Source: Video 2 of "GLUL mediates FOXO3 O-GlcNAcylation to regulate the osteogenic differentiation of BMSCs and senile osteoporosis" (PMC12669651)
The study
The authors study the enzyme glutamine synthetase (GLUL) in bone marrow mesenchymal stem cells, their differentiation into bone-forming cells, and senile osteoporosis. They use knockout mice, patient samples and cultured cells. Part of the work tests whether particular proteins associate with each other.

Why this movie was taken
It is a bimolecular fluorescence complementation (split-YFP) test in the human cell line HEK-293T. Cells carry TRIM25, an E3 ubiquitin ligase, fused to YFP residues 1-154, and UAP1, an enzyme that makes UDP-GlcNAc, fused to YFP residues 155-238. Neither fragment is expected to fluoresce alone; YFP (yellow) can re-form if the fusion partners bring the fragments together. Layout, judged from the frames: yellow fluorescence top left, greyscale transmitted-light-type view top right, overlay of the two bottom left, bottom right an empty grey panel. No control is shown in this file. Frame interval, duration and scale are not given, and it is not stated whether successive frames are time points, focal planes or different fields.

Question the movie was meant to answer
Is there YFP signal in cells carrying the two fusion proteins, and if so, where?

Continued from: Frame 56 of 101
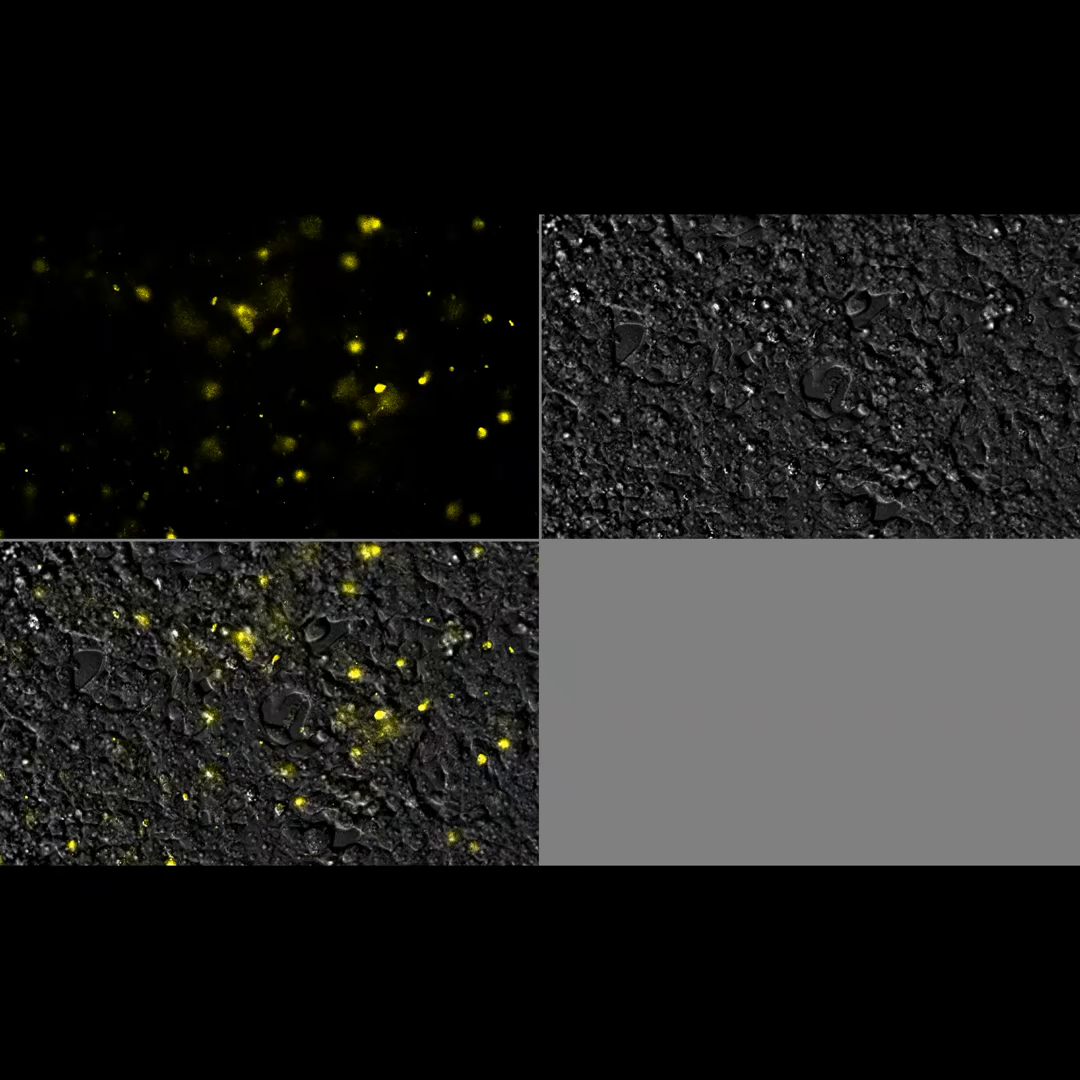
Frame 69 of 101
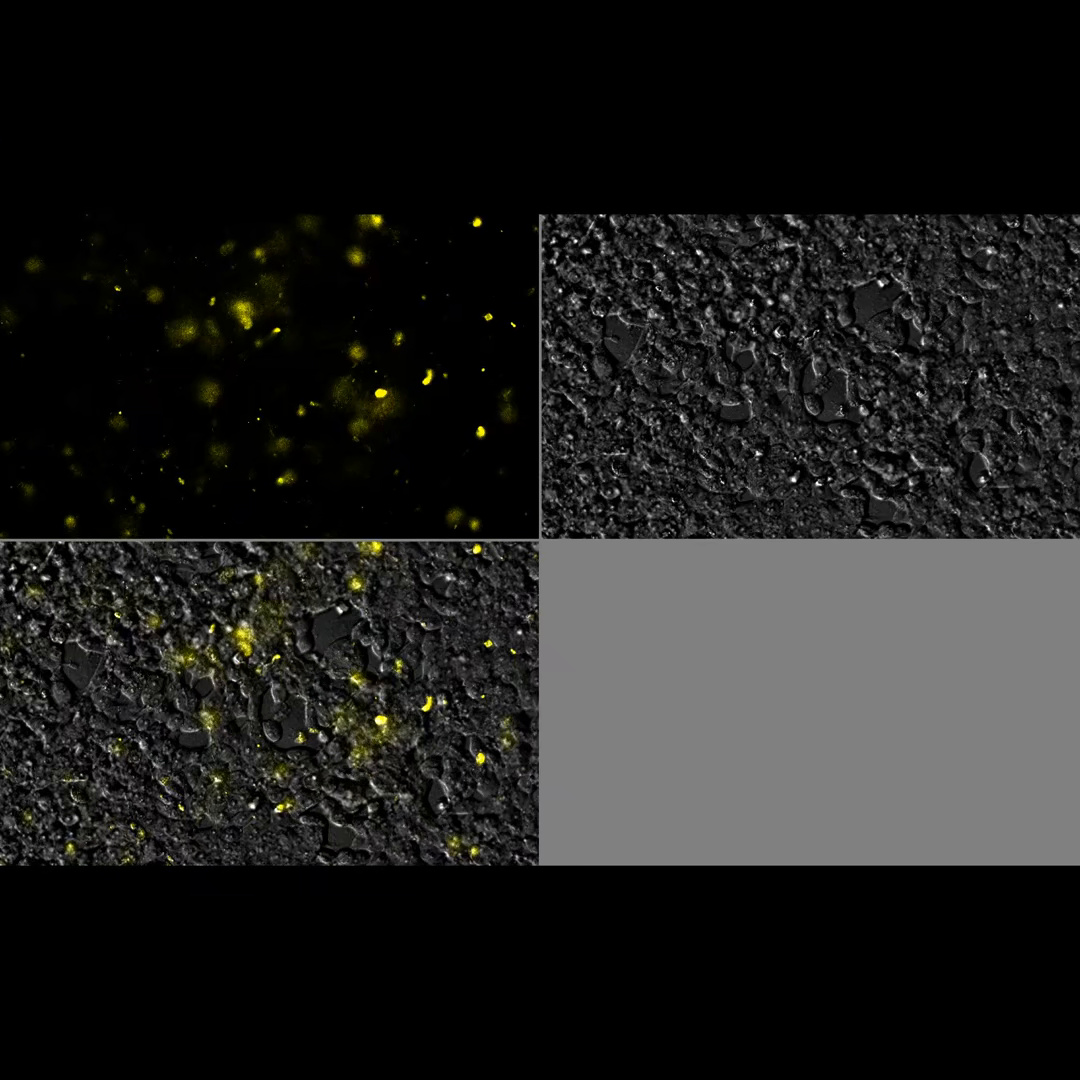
The HEK-293T layer is now clearly opening, probably because contractile tension in crowded cells exceeds their grip on the dish or on each other. The space above and to the right of the centre widens quickly at first, then largely holds, while new openings appear left of the centre and at the lower right. The central area loses its fold and becomes a plain, angular space bordered by rounded cells. These shapes favour true gaps over the flat cells or blisters I allowed earlier.

YFP-channel signal does not follow this opening, and most cells stay dark. The intense source in the right-hand cluster persists and its right-hand neighbour lengthens into a curve. A right-edge source fades to haze and a lower-middle one softens, whereas a haze left of the upper-middle patch strengthens. Rounding or focus explains these opposite changes better than widespread new TRIM25–UAP1 pairing. Small bright specks lie with refractile material inside the central gap, so some signal probably comes from debris or cell remnants.

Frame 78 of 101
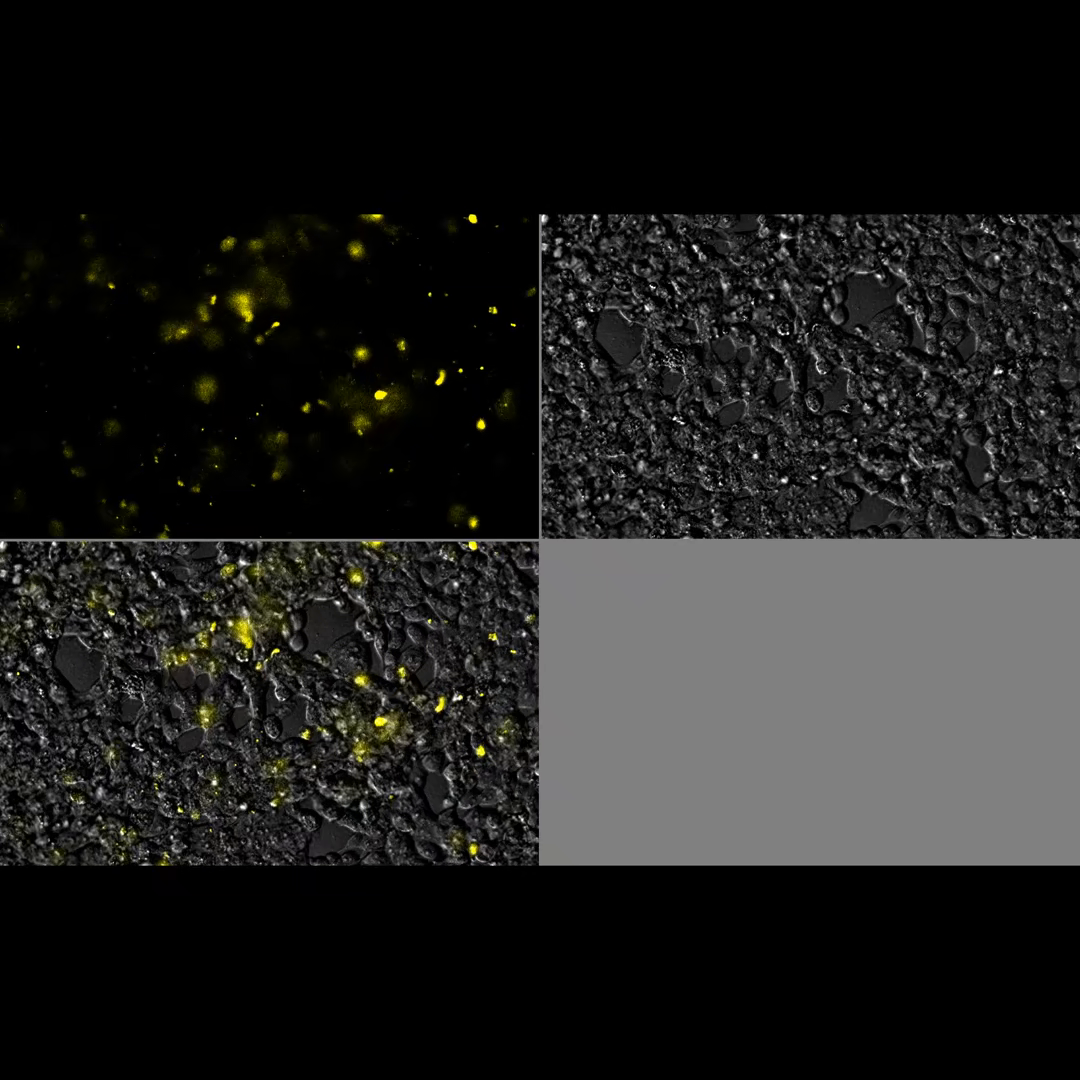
The HEK-293T layer keeps opening gradually, but the cells also reclaim space, so this is remodelling rather than simple loss. The left gap loses the strands that crossed it and becomes a clean polygon, the upper, lower and lower-right gaps widen, and small openings multiply left of the centre. Meanwhile the central gap narrows as neighbours encroach. Cells probably retract where contractile tension beats adhesion and spread again where a free edge lets them. Granular round cells now stand out beside the central gap and near the left gap; they may be dying, but I see no breakup to confirm it.

The YFP-channel signal begins to gain in one region while it is flat or falling elsewhere. Around the upper-middle patch, haze spreads and smaller sources to its left become compact, raising the signal of that neighbourhood by about a sixth. The intense source in the right-hand cluster persists, while its curved neighbour shifts outward and small specks beyond it are too small to be whole cells and possibly debris. The source just above the cluster sharpens as the lower-middle one fades to haze. The upper-middle gain could be accumulating TRIM25–UAP1 complementation in a group of related cells, but cells rounding or piling up there would look the same, and most cells are still dark.

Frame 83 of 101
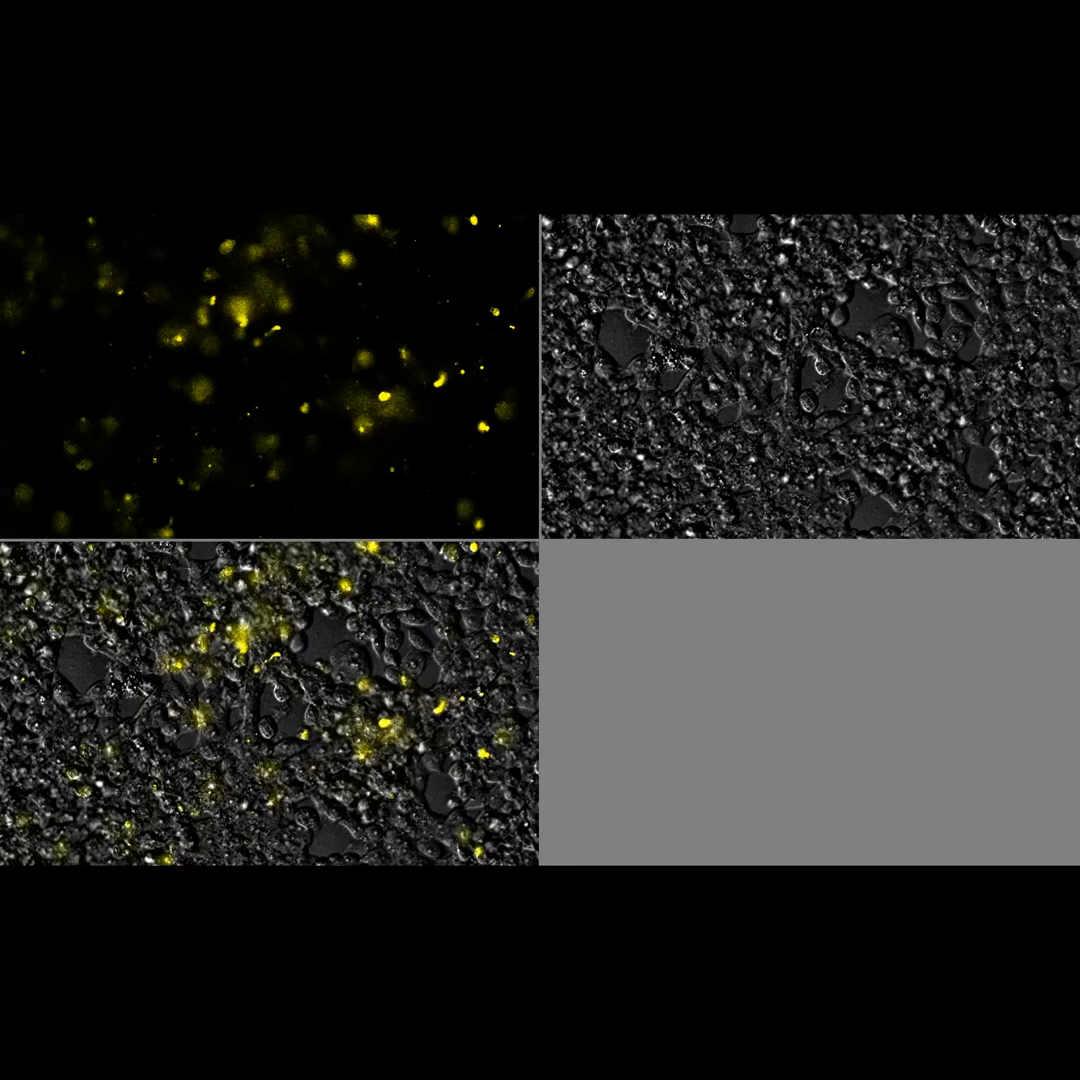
The HEK-293T layer keeps remodelling in both directions. The granular round cell near the left gap loses its rounded outline and spreads into a loose patch of refractile granules. This could be a dying cell coming apart, but the granules stay together between neighbouring cells, so a granule-laden cell flattening there is also possible. The patch has little or no YFP-channel signal, so such material is not necessarily bright here.

Neighbours occupy part of the upper gap at its lower right, and the small openings left of centre mostly fill in. To the right of the upper gap, cells stand farther apart as separate spindle or rounded shapes, probably because they are losing contact with one another while staying attached to the dish. Relief in the transmitted-light view also increases across the layer, as expected if many cells are becoming rounder and thicker.

The YFP-channel signal is now rising as a whole, by about 15% in this interval. The upper-middle and upper-left hazes strengthen, haze builds around the intense source in the right-hand cluster, which itself holds, and faint cell-sized sources emerge at the lower left. The source just above the cluster fades back to haze, and one near the top drifts sideways intact, as if carried by a moving cell. Accumulating reassembled YFP fits the gain, but so do rounding, piling and stress-related autofluorescence. Most cells remain dark.

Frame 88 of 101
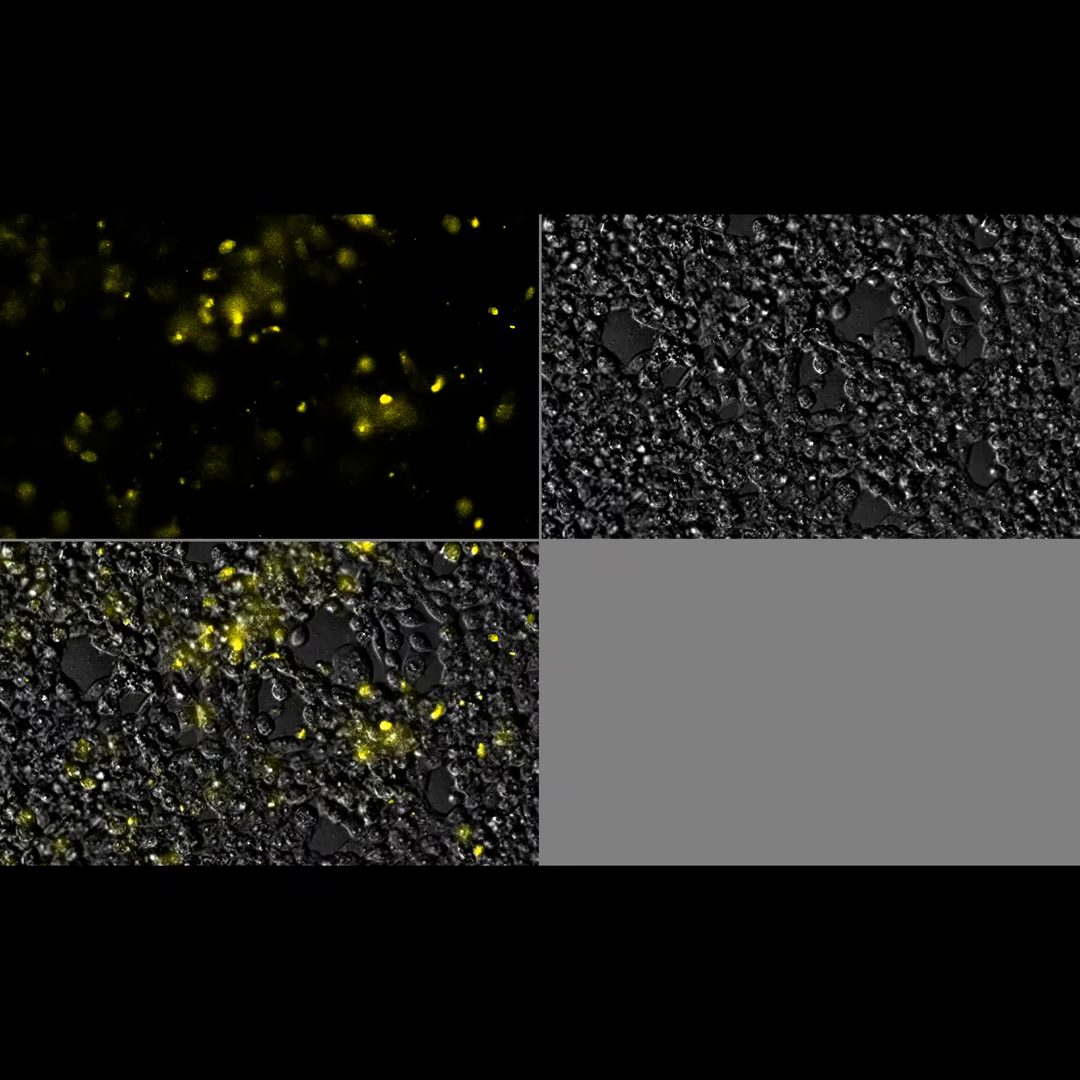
The HEK-293T layer opens further on one side: the upper gap widens, and to its right a second open area grows as separate cells retract from one another, while an oval cell stands more exposed at the upper gap's left margin. The central gap holds its size, and cells press further into the small opening left of centre. Retraction therefore outpaces spreading near the upper gap but not elsewhere. The granules beside the left gap stay in place without rounding back into a cell, as neighbours bulge up around them.

The YFP-channel signal rises faster, by nearly a quarter in this interval. The haze around the upper-middle patch spreads and strengthens as smaller sources beside it sharpen, haze grows around the unchanged intense source in the right-hand cluster, and a group of cell-sized sources at the lower left becomes distinct, so places that were nearly dark now join. A compact source near the top softens, and the source near the right edge elongates. The thin curved structure has a separate spot at one end, which fits a fragmenting remnant. Regional gains of this kind go beyond the earlier exchange of bright and soft spots. They fit YFP building up in some cells, but cells piling, rounding or becoming autofluorescent remain possible, and most cells are still dark.

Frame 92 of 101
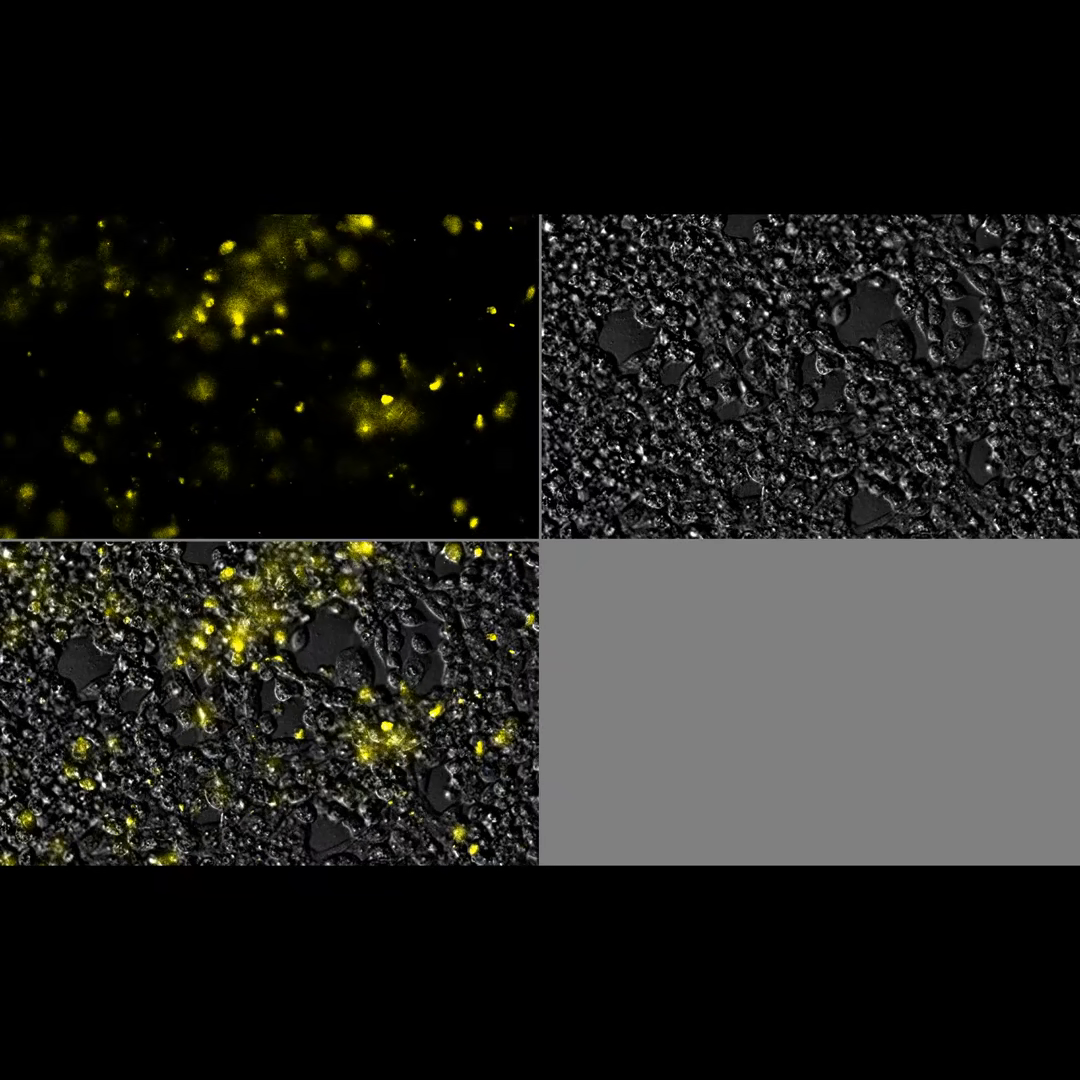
The HEK-293T cells keep reclaiming some spaces while new ones open elsewhere. Cells press further into the central gap and narrow the lower-right gap, whereas the space to the right of the upper gap widens and a small opening appears between neighbours left of the lower gap. The upper gap persists with granular cells still at its margin, so spreading and retraction remain locally balanced. The granules beside the left gap stay at the rim between rounded neighbours, so they are attached material or part of a living cell rather than drifting debris.

The YFP-channel signal rises by nearly a third, but most of this comes in one step between frames 91 and 92. Sources in every part of the field brighten together, and the TRIM25–GLUL culture (Video 1) brightens throughout at the same frame. A slowly maturing YFP cannot switch on everywhere at once, so the step is probably a shared change in illumination, focus or display. Before it, the upper-middle and upper-left hazes, the right-hand cluster and the lower-left group were already growing slowly, and that part could reflect accumulating YFP or thicker, rounder cells. The intense source in the right-hand cluster holds, and most cells remain dark.

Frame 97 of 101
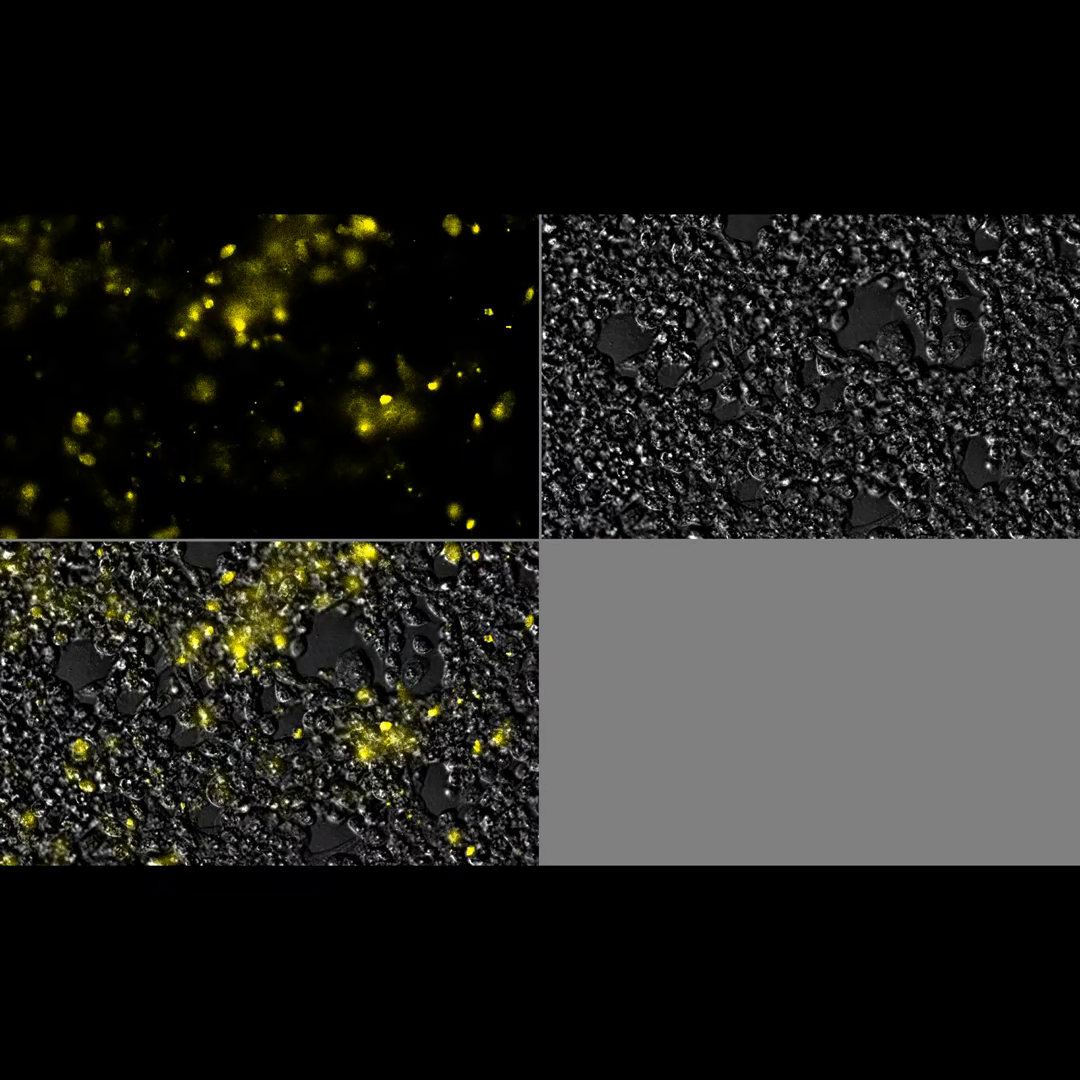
The HEK-293T cells keep adjusting their borders without opening or sealing the layer as a whole. Cells crowd further into the central gap, which loses about two fifths of its open area and is divided by a cell hanging into it, and the oval cell at the left margin of the upper gap becomes less exposed, probably by flattening or slipping back among its neighbours. The upper gap and the open area to its right persist, with granular cells still attached inside. Elsewhere the layer now looks uniformly granular and high in relief, which fits cells that have become rounder and more tightly packed.

The YFP-channel signal keeps rising, by more than a tenth, and the brightness gained in the last interval is not lost. The upper-middle haze becomes continuous, the upper-left haze strengthens, and the right-hand cluster brightens around its unchanged intense source, while the curved source to its right contracts to a smaller spot. Part of this comes in a small step, shared across the field, between frames 96 and 97, so imaging contributes again. The haze in the cluster shows faint rounded outlines, perhaps nuclei or overlapping cells, but without a nuclear marker they do not locate a TRIM25–UAP1 complex. Well-exposed cells in the upper gap stay dark.

